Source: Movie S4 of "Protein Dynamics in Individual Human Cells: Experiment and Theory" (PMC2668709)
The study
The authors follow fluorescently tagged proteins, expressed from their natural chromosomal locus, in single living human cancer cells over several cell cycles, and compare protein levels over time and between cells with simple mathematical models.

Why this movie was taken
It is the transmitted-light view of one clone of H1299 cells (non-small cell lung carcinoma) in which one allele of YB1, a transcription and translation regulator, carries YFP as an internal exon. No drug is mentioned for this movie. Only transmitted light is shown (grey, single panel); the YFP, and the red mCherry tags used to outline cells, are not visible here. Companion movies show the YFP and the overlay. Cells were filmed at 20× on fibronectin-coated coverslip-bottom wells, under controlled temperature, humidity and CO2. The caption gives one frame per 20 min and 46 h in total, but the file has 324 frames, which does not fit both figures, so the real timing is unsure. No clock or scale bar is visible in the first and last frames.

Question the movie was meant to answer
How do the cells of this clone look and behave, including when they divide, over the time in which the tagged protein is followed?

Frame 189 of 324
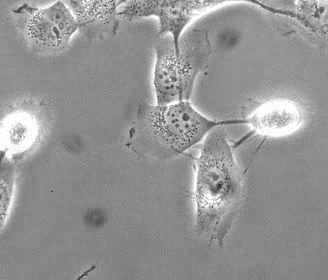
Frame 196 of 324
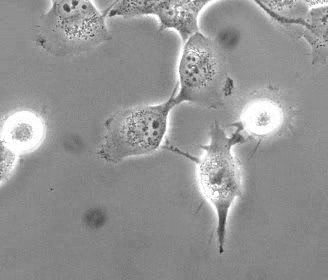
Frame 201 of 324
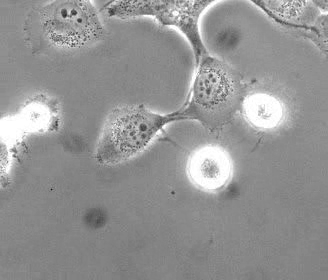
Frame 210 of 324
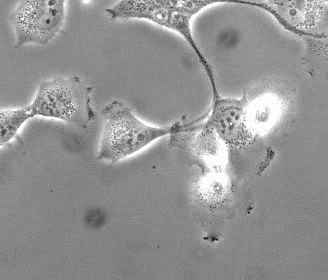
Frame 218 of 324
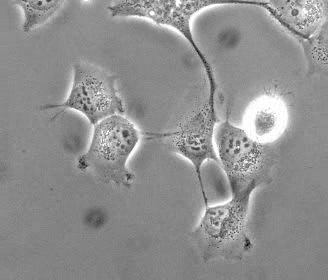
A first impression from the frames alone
A cell stays fully rounded for about 42 frames, yet most of this wait comes before mitosis proper. Frames: she is a bright compact body from about 181 (seen at 185, 189, 194, 196, 201, 204, 210, 213, 218, 222) and is two bodies by 231; the notes place cleavage at 223. Her sister rounds later but cleaves about 20 frames earlier. The notes, using the companion film, say tagged YB1 stayed nuclear until 216. Established: rounding is normally coupled to mitotic entry through CDK1, and a cell round this long would usually be scored as mitotically arrested. Inference: here cortical rounding or adhesion loss is uncoupled from nuclear envelope breakdown, as in a stalled late G2, antephase-like or prophase state, or an adhesion failure unrelated to the cycle. If common, transmitted-light mitotic timing in this clone library would be wrong for some cells.

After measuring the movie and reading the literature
One cancer cell rounds up long before mitosis
In 1 of 8 divisions scored, a lung cancer cell became bright and compact about 34 frames before its nuclear protein was released, then divided 6 frames later, so most of its time as a rounded cell appears to come before mitosis proper.

Not testable here: cycle phase, CDK1 activity, adhesion and envelope integrity, because no marker for them was filmed. What can be tested is shape against the place of tagged YB1.

That observation holds for 1 of 8 divisions scored. Cell R becomes bright and compact at frame 182-184 and cleaves at 223. It is oval and tethered until about 192 and truly round only from about 194, so 'fully rounded for 42 frames' should read 40 frames bright, 29 round. YB1 stays in a compact nucleus-like body through 216 and is even at 217. Bright area rises about 40% in that one frame while total signal rises 5%. Its sister S makes the same step at 198-199, one frame after becoming bright.

Rounding to release takes 1 to about 13 frames in the other seven divisions and 34 in R; release to cleavage takes 3-5 and 6. Nearly all the excess is therefore before release. Thickness or focus would not change the pattern in one frame with the halo unchanged. That release marks envelope breakdown is inference.

The first reader's stalled late G2 or prophase is neither shown nor excluded. Against it, R's nuclear YB1 already trailed S's by 12-24 frames at 102-132, before rounding, and R cleaved 20 frames later. But the apparent lag swells to about 40 frames on a plateau at 150-168, R's signal is nearly flat at 198-216, pixels clip, and R has the slowest release to cleavage. Weak adhesion is the simplest cause: R was already retracted near 157-166. This is inference. Sisterhood was read by eye, against the automatic track.

Elsewhere, 0 of 2 other clones opened show so long a lead. One PRC1 cell leads by 12-14 frames; zoomed ANLN cells do not. So the worry that mitotic timing across the library is wrong is not supported.

Hours are unsure: captions say 46 h, Text S1 92 h. The stated cycle suggests about 6 min per frame, making the lead roughly 3.5-5 h.

The parts of the paper I read (text passages, Fig 1, Fig S2, Text S1) do not report this. Nearest is G2 adhesion loss several hours before mitosis (PMC6122981); interphase rounding after de-adhesion is also known (PMC10165398). What is left as new is one untreated cell followed through to division.

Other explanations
1. Prolonged mitosis or mitotic arrest from 182 (5%). Against: nucleus-like YB1 until 216, release as in the sister, cleavage 6 frames later.
2. Nuclear-looking signal is only cell thickness or focus (5%). Against: halo size hardly changes at 216-217 while the pattern changes in one frame; S shows the same step; signal off-centre with a sharp edge at 214-216. For: at 194-204 the round cell is blurred and the nuclear edge is soft.
3. YB1 on condensed chromatin with the envelope already open (about 10%). Against: no chromosome-bound signal after 217 or in the other mitotic cells. Not testable without a histone marker.
4. Stalled late G2 or antephase-like delay together with rounding (about 15%). For: R's cycle is 20 frames longer than S's; flat YFP at 198-216; slowest release to cleavage. Against: the lag predates rounding.
5. Extreme of ordinary variation in pre-mitotic rounding: leads of 1-13 frames in the other seven form a spread (overlaps the best reading).

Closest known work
Nearest: PMC6122981 (opened, passages). In HeLa/U2OS, adhesion complex area falls in G2 and disassembly occurs several hours before mitosis through inhibitory phosphorylation of CDK1. Same: adhesion change hours before mitosis. Differs: it prepares cells for rapid rounding at entry; full rounding hours ahead is not in the passages read.
PMC10165398 (opened, passages). Interphase HeLa cells round after partial de-adhesion, without Ect2, leaving retraction fibres. Same: full rounding in interphase. Differs: enzyme-induced over 15 min, not followed to division.
Abstracts only: PMC9106588 (kindlin loss at mitotic entry), PMC3763371 (Ect2 drives mitotic rounding), PMC7423972 (review).
Left as new: one untreated H1299 cell followed from early rounding, with nuclear YB1 retained, to release and prompt cleavage.

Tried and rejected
Duplicate or spliced frames: none found in the phase or YFP movie. Thickness, focus and saturation: checked against the sister and the near-constant total; pixels clip at 255, so core drop and late totals are lower bounds. Stall test from both sisters' YFP: lag precedes rounding, but plateaus and clipping make it inconclusive for the rounded period. Automatic back-track of R ended on the other mother's daughter and was replaced by reading the overlay. Halo threshold is unreliable for A (brighter early frames) and E (neighbour halos). PRC1 nucleus versus spindle in round cells is ambiguous, because PRC1 binds the spindle. Cause of rounding: no test possible here.

